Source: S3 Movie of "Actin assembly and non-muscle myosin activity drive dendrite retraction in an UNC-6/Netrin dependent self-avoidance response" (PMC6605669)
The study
The authors use genetics and live imaging in C. elegans to ask how the cytoskeleton takes part in growth and self-avoidance of dendrites of the PVD sensory neuron. PVD has a lengthwise 1° dendrite, 2° branches along the dorsal-ventral axis, 3° branches that form T-junctions with them, and terminal 4° branches.

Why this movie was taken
To follow an actin marker in PVD dendrites during development. Left panel: PVD::mCherry, a cytosolic marker. Right panel: PVD::LifeAct::GFP, which binds filamentous and monomeric actin. Both seem to be shown in rainbow intensity colours (blue low, red high); no colour key is given. The text gives late L3/early L4 larvae; no mutation is stated and the exact strain is unsure. Immobilised animal, spinning disk confocal, 100X objective, deconvolved. The caption says 1.3 min intervals over 60 min; the overprinted clock runs to about 58 min over 59 frames, nearer 1 min per frame. Scale bar 5 µm. Spherical objects are autofluorescent granules.

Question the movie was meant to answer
How does the LifeAct::GFP signal in 3° dendrites behave over time and along the branches, compared with cytosolic mCherry?

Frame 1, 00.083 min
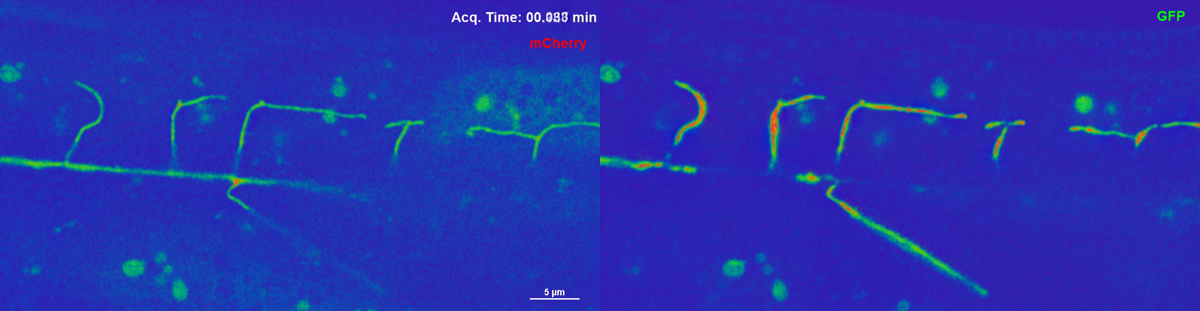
PVD is a mechanosensory and nociceptive neuron that spreads its dendrites as a thin sheet under the worm's skin. Other work shows that the 1° dendrite is microtubule-rich, while higher-order branches rely more on actin to extend, turn and retract. 3° branches from neighbouring 2° stems grow toward each other and normally withdraw on contact, which leaves gaps and keeps the arbor from overlapping itself. Cytosolic mCherry reports where dendrite cytoplasm is, so LifeAct::GFP can be compared with it to see where actin concentrates as branches grow or meet.

The arbor is caught partway through construction. Along one side of the 1° dendrite, several 2° stems have bent into 3° branches; some have only one arm, others have a T-junction, and gaps still separate most neighbours. LifeAct is already unevenly distributed: it is strong in 2° and 3° branches but broken into short patches along the 1° dendrite, where mCherry is continuous. It also weakens at the base of some stems and marks a long oblique process on the opposite side that mCherry barely shows. Actin is therefore probably enriched in younger branches beyond what cytoplasmic volume explains, although LifeAct also binds monomer. One frame cannot show which tips are growing.

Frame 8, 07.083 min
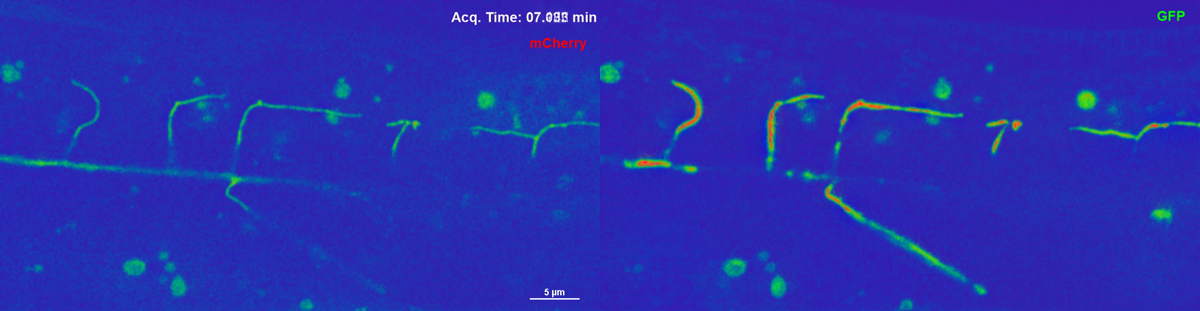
PVD is rearranging its actin inside branches that hardly change length. The clearest case is the 3° T-junction farthest along the row: LifeAct drains from its 2° stem and rises first in the near half of the arm facing the short T-branch, then in the opposite arm, while mCherry still fills the stem. Along the 1° dendrite, one patch brightens and separates from its neighbouring signal, and another, by the oblique process, breaks into small puncta. LifeAct also appears at the bases of some 2° stems, while in the oblique process its peak shifts toward the 1° dendrite.

These changes build over several minutes without matching mCherry changes, so they probably reflect local filament assembly and disassembly or transport, which LifeAct alone cannot separate. Overall mCherry dimming is probably bleaching. The short T-shaped branch is different: its arm thins and leaves a bright bead near the tip in both markers, so cytoplasm is gathering there too, possibly before a retraction. The facing arm of the farthest T draws back by about 0.5 µm in both markers as LifeAct leaves its tip, so the gap between these neighbours widens to about 5 µm and they make no contact.

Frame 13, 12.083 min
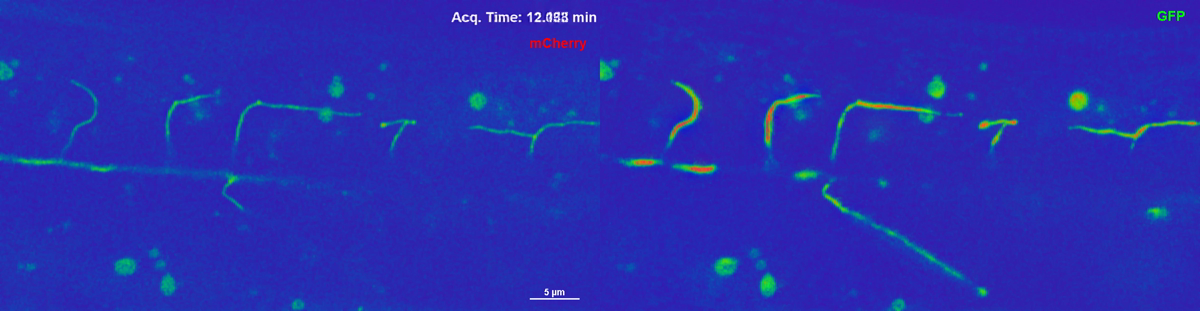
PVD keeps redistributing actin within a nearly stationary arbor, now in both directions along branches. In the long single-armed branch beside the oblique process, the LifeAct peak spreads from the bend out along the 3° arm, but the tip does not advance, so enrichment here is not enough to extend it. LifeAct briefly reaches the base of the neighbouring L-shaped branch, then clears from it while mCherry still marks the stem: the basal signal noted earlier was transient. The long branch's stem base brightens more weakly.

The 1° dendrite builds a new domain over about two minutes: a punctum appears some 2 µm ahead of a smaller patch, brightens, and joins it into a strong domain about 4 µm long. mCherry rises slightly there too, so local swelling may contribute. Near the oblique process, scattered puncta give way to one patch, while LifeAct in that process falls. Local assembly, transport or both could explain this.

The short T-branch did not retract, as I had suggested it might; LifeAct refilled its thinned arm. Neighbouring 3° branches still have not met.

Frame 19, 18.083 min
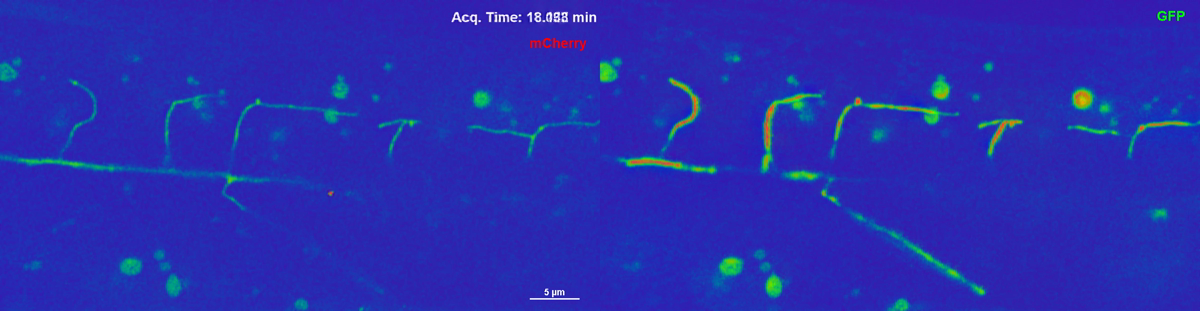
PVD now shifts actin back toward the cell-body side of several branches. In the long single-armed branch, LifeAct fades from its 3° arm and climbs in the 2° stem over the last two minutes, leaving a small focus at the bend. At the farthest T-junction LifeAct refills the stem while one arm dims, and in the neighbouring L-shaped branch a separate spot appears at the stem base and then joins the signal above. Basal actin thus recurs, rather than being the one-off my last note implied.

One tip does move. The short T-branch fills the arm facing the farthest T with LifeAct and extends it by about half a micrometre between 14 and 16 min, in both markers; by 18 min the peak has passed to the stem and the arm has begun to shorten.

Along the 1° dendrite, two patches fuse and the peak passes to the older one, while the patch near the oblique process lengthens. That process brightens at its kink for about three minutes, then dims there as its outer shaft strengthens.

mCherry shows no matching shifts within the branches, so bulk cytoplasmic flow is unlikely. The separate basal spot suggests local assembly, though transport remains possible.

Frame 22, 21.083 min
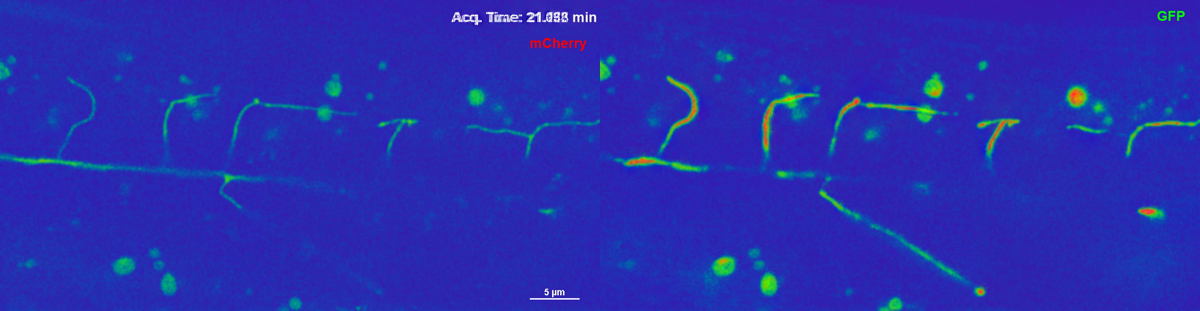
PVD reverses part of the actin shift described last time: LifeAct clears from two stem bases and builds farther out, while most branch tips stay nearly still. In the L-shaped branch, the basal signal persists for two minutes, weakens, then almost disappears by 21 min, although mCherry still marks the stem. In its long single-armed neighbour, LifeAct leaves the mid-stem and joins the focus at the bend, while a weak zone remains just past the bend. The farthest T-junction does not follow: its stem stays filled as its arm facing the short T-branch drains.

Along the 1° dendrite, a punctum appears beside the older patch, brightens and vanishes within about three minutes. The patch near the oblique process fades, then recovers mainly at one end. Such local turnover suggests assembly and disassembly, but transport remains possible.

Across the 1° dendrite, a short isolated segment sharpens and extends from about 1 to over 2 µm in both markers, with strong LifeAct in its new part. The blurred stretch beside it hardly changes, so growth is more likely than a focus shift.

The oblique process brightens just beyond its kink and gains a bead at its tip in the last frame only, without visible extension.

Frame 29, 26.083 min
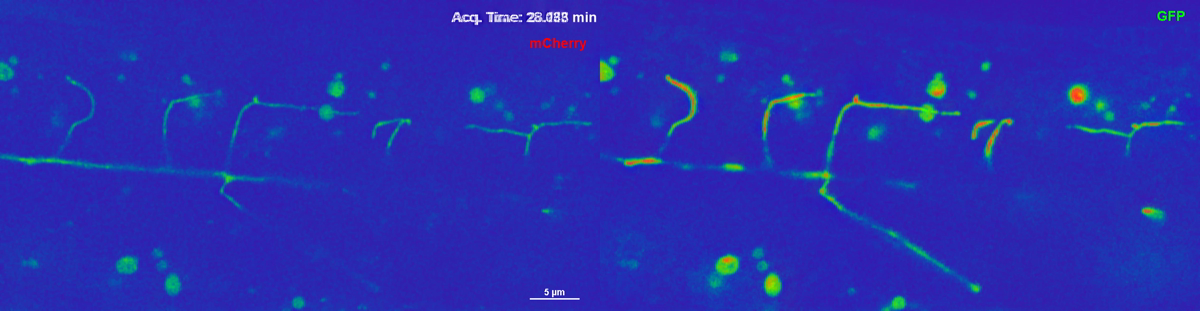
PVD now changes shape as well as actin distribution. One arm of the short T-branch grows about 1.2 µm in four minutes and curves toward the 1° dendrite in both markers, rich in LifeAct along its new part, while the opposite arm shortens by about half a micrometre. Across the 1° dendrite, the isolated segment first reaches about 3.4 µm, then shrinks to about 2 µm.

In the long single-armed branch, LifeAct spreads backward from the arm over several minutes and refills the weak zone past the bend; only by 28 min does it also fill the stem, until now broken into puncta. At the same time, the 1° dendrite patch near the oblique process, after fading, rebuilds as a longer, stronger domain reaching the junction, so signal runs almost continuously across the branch point. mCherry barely changes, so the cytoplasmic path was already open.

The curved branch does the opposite: LifeAct clears from its stem while mCherry remains.

Farther along the 1° dendrite, faint puncta appear ahead of the older patch; signal joins them, then the middle clears and leaves an isolated patch. Assembly ahead of the patch or transport could explain this. The oblique process loses its tip bead without extending.

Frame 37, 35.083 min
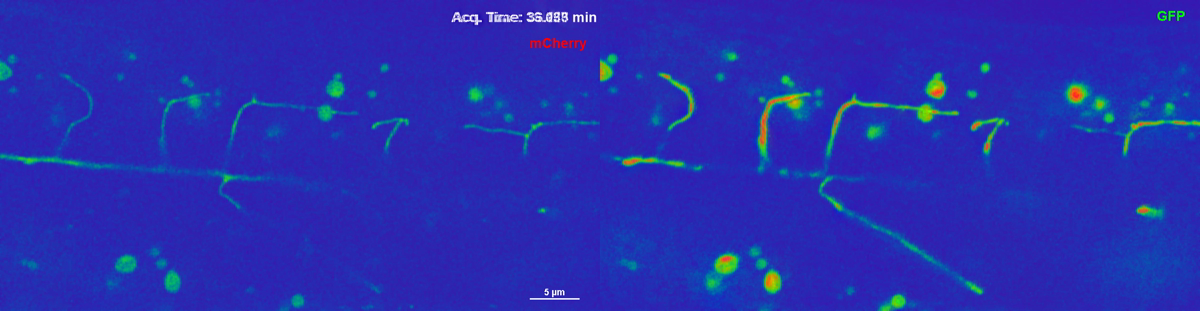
PVD loads actin into one branch while emptying its neighbour. In the L-shaped branch, small puncta appear at the stem base by about 29 min. Two minutes later LifeAct fills the whole stem and bend, strongest at the base, and over the next four to five minutes the peak shifts to mid-stem as the base dims. mCherry rises only slightly, so volume alone is unlikely to explain the surge. Assembly starting at the base, followed by outward transport or basal disassembly, would fit.

The curved branch meanwhile loses LifeAct progressively from stem to arc, until around 32 min only its outer part is strong; signal then returns along the arc. mCherry shows that the branch itself stays intact.

The isolated 1° dendrite patch vanishes just as the L-shaped stem fills, while the older patch lengthens toward its former position. Transfer into either is possible, but no signal can be traced across.

The continuous stretch at the oblique-process junction was temporary: it fragments by 31 min, and the neighbouring stem later refills. At the farthest T-junction, LifeAct leaves one arm and builds in the stem and opposite arm. The short T-branch's curved arm loses its recent extension by 34 min in both markers, then starts to lengthen again.

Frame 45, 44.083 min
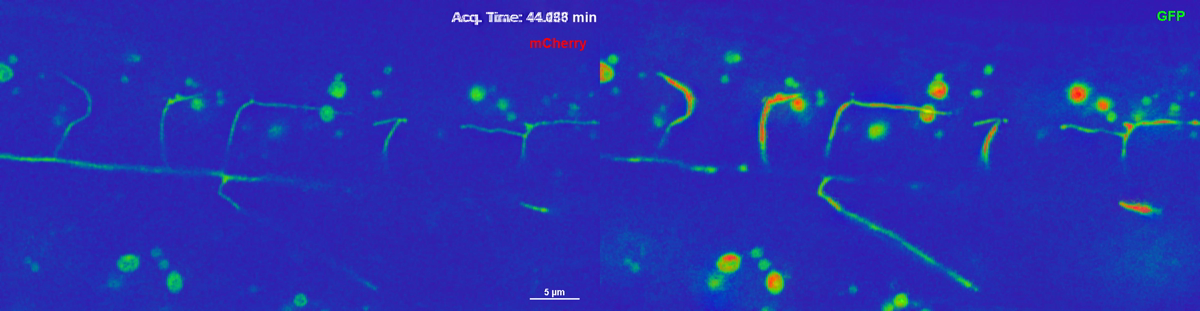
PVD advances an actin patch along its 1° dendrite in steps. The older patch gains a focus at its leading end by about 39 min and splits. The leading part then moves roughly 3 µm toward the L-shaped branch by 44 min, mostly in the last three minutes, as the rear fades and a new punctum appears ahead. mCherry stays continuous throughout. This pace, about 0.6 µm/min, is far below typical motor transport and somewhat slower than the actin blobs that move both ways and split in fly dendrites (PMC6168249), so assembly in front with disassembly behind is likely, though LifeAct cannot prove it.

Two branches swell locally. From about 39 to 41 min, bright bulges form just past the L-shaped branch's bend and where the farthest T's outer arm turns; both markers rise. Other work found actin-rich swellings just before PVD branches sprout (PMC8290545). At the farthest T a small nub projects by 44 min.

The curved branch concentrates LifeAct low in its stem, then around its arc. The short T-branch's curved arm regrows to about 3.5 µm, then retracts by 43 min as its LifeAct falls. Across the 1° dendrite, the isolated segment again lengthens, from about 2 to nearly 4 µm in both markers; the blurred stretch beside it barely changes, which favours growth over focus drift.

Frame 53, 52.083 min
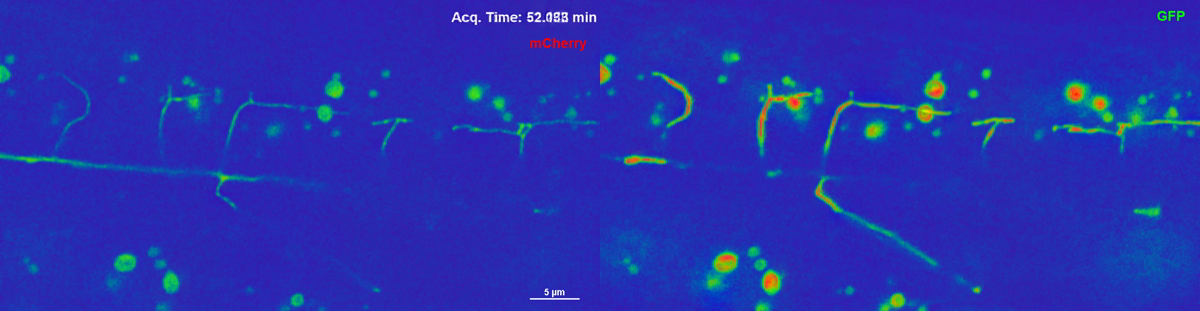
PVD now makes small new outgrowths where actin and cytoplasm had accumulated. In the L-shaped branch, a spur about 1 µm long emerges at the bend by 46 to 47 min, pointing away from the 1° dendrite, and remains through 52 min. At the farthest T, the nub persists and by 50 min a second strand links it to the junction beside the original path, with strong LifeAct in it. Matching mCherry supports real protrusion at both sites, possibly nascent branches. LifeAct and swelling came first, consistent with actin supporting outgrowth but not proving it drove it. In the long single-armed branch, LifeAct enters a small spur already at the bend while the bend itself clears.

At the farthest T-junction, LifeAct leaves the stem and refills the arm facing the short T-branch; about three minutes after refilling began, that arm advances about 1 µm. The facing arm of the short T-branch lengthens by about 0.5 µm, and the gap narrows from 5.5 to roughly 4 µm.

The 1° dendrite does not sustain its patch advance: the leading patch fades while a strong domain rebuilds behind it. In the oblique process, LifeAct rises at the kink and thins behind the tip.

The isolated segment shortens from over 4 to about 2 µm in both markers; its blurred neighbour persists, so retraction is more likely than focus drift.

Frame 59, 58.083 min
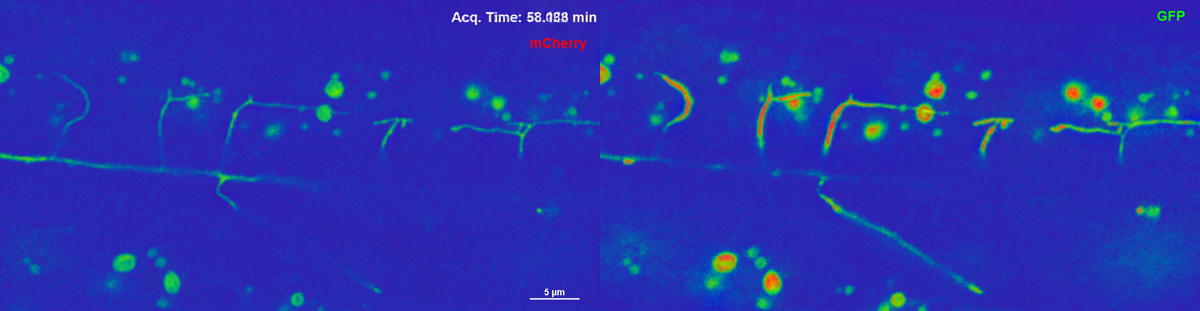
PVD ends the recording by taking down actin in its 1° dendrite while most 3° branches stay loaded. The strong 1° domain shrinks stepwise from its leading end to a small remnant, and faint puncta scattered ahead of it around 54 min mostly fade without building a new patch. mCherry remains continuous, so the dendrite itself does not break or retract; net filament disassembly is likely, though transport remains possible.

The curved branch again shows a separate punctum in its stem, which joins the arc's signal a minute later and then fades. In the long single-armed branch, LifeAct drains from the arm and concentrates in mid-stem; the short T-branch refills its stem. The oblique process drains at its kink and fills behind its tip, which does not advance.

The L-shaped branch's spur and the farthest T's new strand both persist in the two markers, strengthening the case for nascent branches. The isolated segment stays short. Facing 3° arms keep their recent gains but remain about 3.7 µm apart, so this movie never shows contact-induced withdrawal. Across the hour, actin is repeatedly redistributed in both directions, while tips extend and retract by about 0.5 to 2 µm and little net length is added.

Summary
PVD builds its arbor by extending, turning and retracting actin-rich branches from a microtubule-rich 1° dendrite. Here the arbor is caught partly built. During the hour it mostly redistributes actin, while a few tips extend and retract by 0.5 to 2 µm. From 0 to 12 min, LifeAct spreads from stems into some 3° arms while patches grow in the 1° dendrite. Around 18 min it returns to several stems. From 22 to 26 min one short-T arm grows about 1.2 µm, then loses it by 34 min; a smaller regrowth is lost by 43 min. At 28 min signal briefly links the 1° dendrite to a filled 2° stem. From 29 to 36 min the L-shaped branch loads actin from its base while the curved branch empties and begins to refill. From 39 to 44 min a 1° patch advances about 3 µm and two branches swell; small outgrowths stand near both swellings by 47 min and persist. Facing 3° arms then approach from 5.5 to 3.7 µm but never meet.

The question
The movie answers this partly. LifeAct in 3° dendrites is uneven and changes within minutes, shifting both ways between stem, bend and arm, whereas mCherry stays comparatively continuous and stable. The long single-armed branch shows this best: its peak lies along the arm at 12 min, is more even through stem and arm at 28 min, and lies in the stem at 58 min. Bulk cytoplasmic flow is therefore unlikely. The link to growth is loose. The short-T arm is rich in LifeAct as it extends and poorer when it retracts, and the farthest T's facing arm refills about three minutes before its tip advances; yet arms often carry as much LifeAct without extending. The movie cannot separate assembly from transport, or filaments from monomer, and no contact tests self-avoidance. Granules also brighten in the LifeAct channel and the strongest signal saturates the display, so positions are safer evidence than absolute intensity.

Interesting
1. Swelling precedes outgrowth at two sites. The L-shaped branch and the farthest T bulge in both markers for several minutes, and each then carries a process about 1 µm long. Other work reports actin-rich swellings before PVD branching (PMC8290545). I am confident of the order at both sites, but two cases cannot show cause, and in the L-shaped branch the spur arises slightly to one side of the bulge. Imaging every 15 s with acute Arp2/3 or UNC-34/Ena loss would test it.

2. The 1° dendrite holds mobile actin patches that split, fade and once advance at about 0.6 µm/min. They resemble fly actin blobs, which average 1.4 µm/min and keep moving when microtubules are disrupted (PMC6168249). I am confident they exist and moderately confident of assembly. Bleaching half a patch, or acutely inhibiting Arp2/3 or formin, would help. LifeAct also recurs as separate puncta at 2° stem bases, sometimes joining signal above; photoconverting tagged actin would show where it comes from.

3. An isolated process across the 1° dendrite extends and shortens three times, peaking near 22, 34 and 45 min at about 3 to 4 µm, in both markers. The blurred stretch beside it hardly changes, so real extension and retraction is more likely than focus drift. My confidence is moderate. Full z-stacks with a membrane marker would settle this, and would also show whether the oblique process, rich in LifeAct but faint in mCherry beyond its kink, is simply thin.

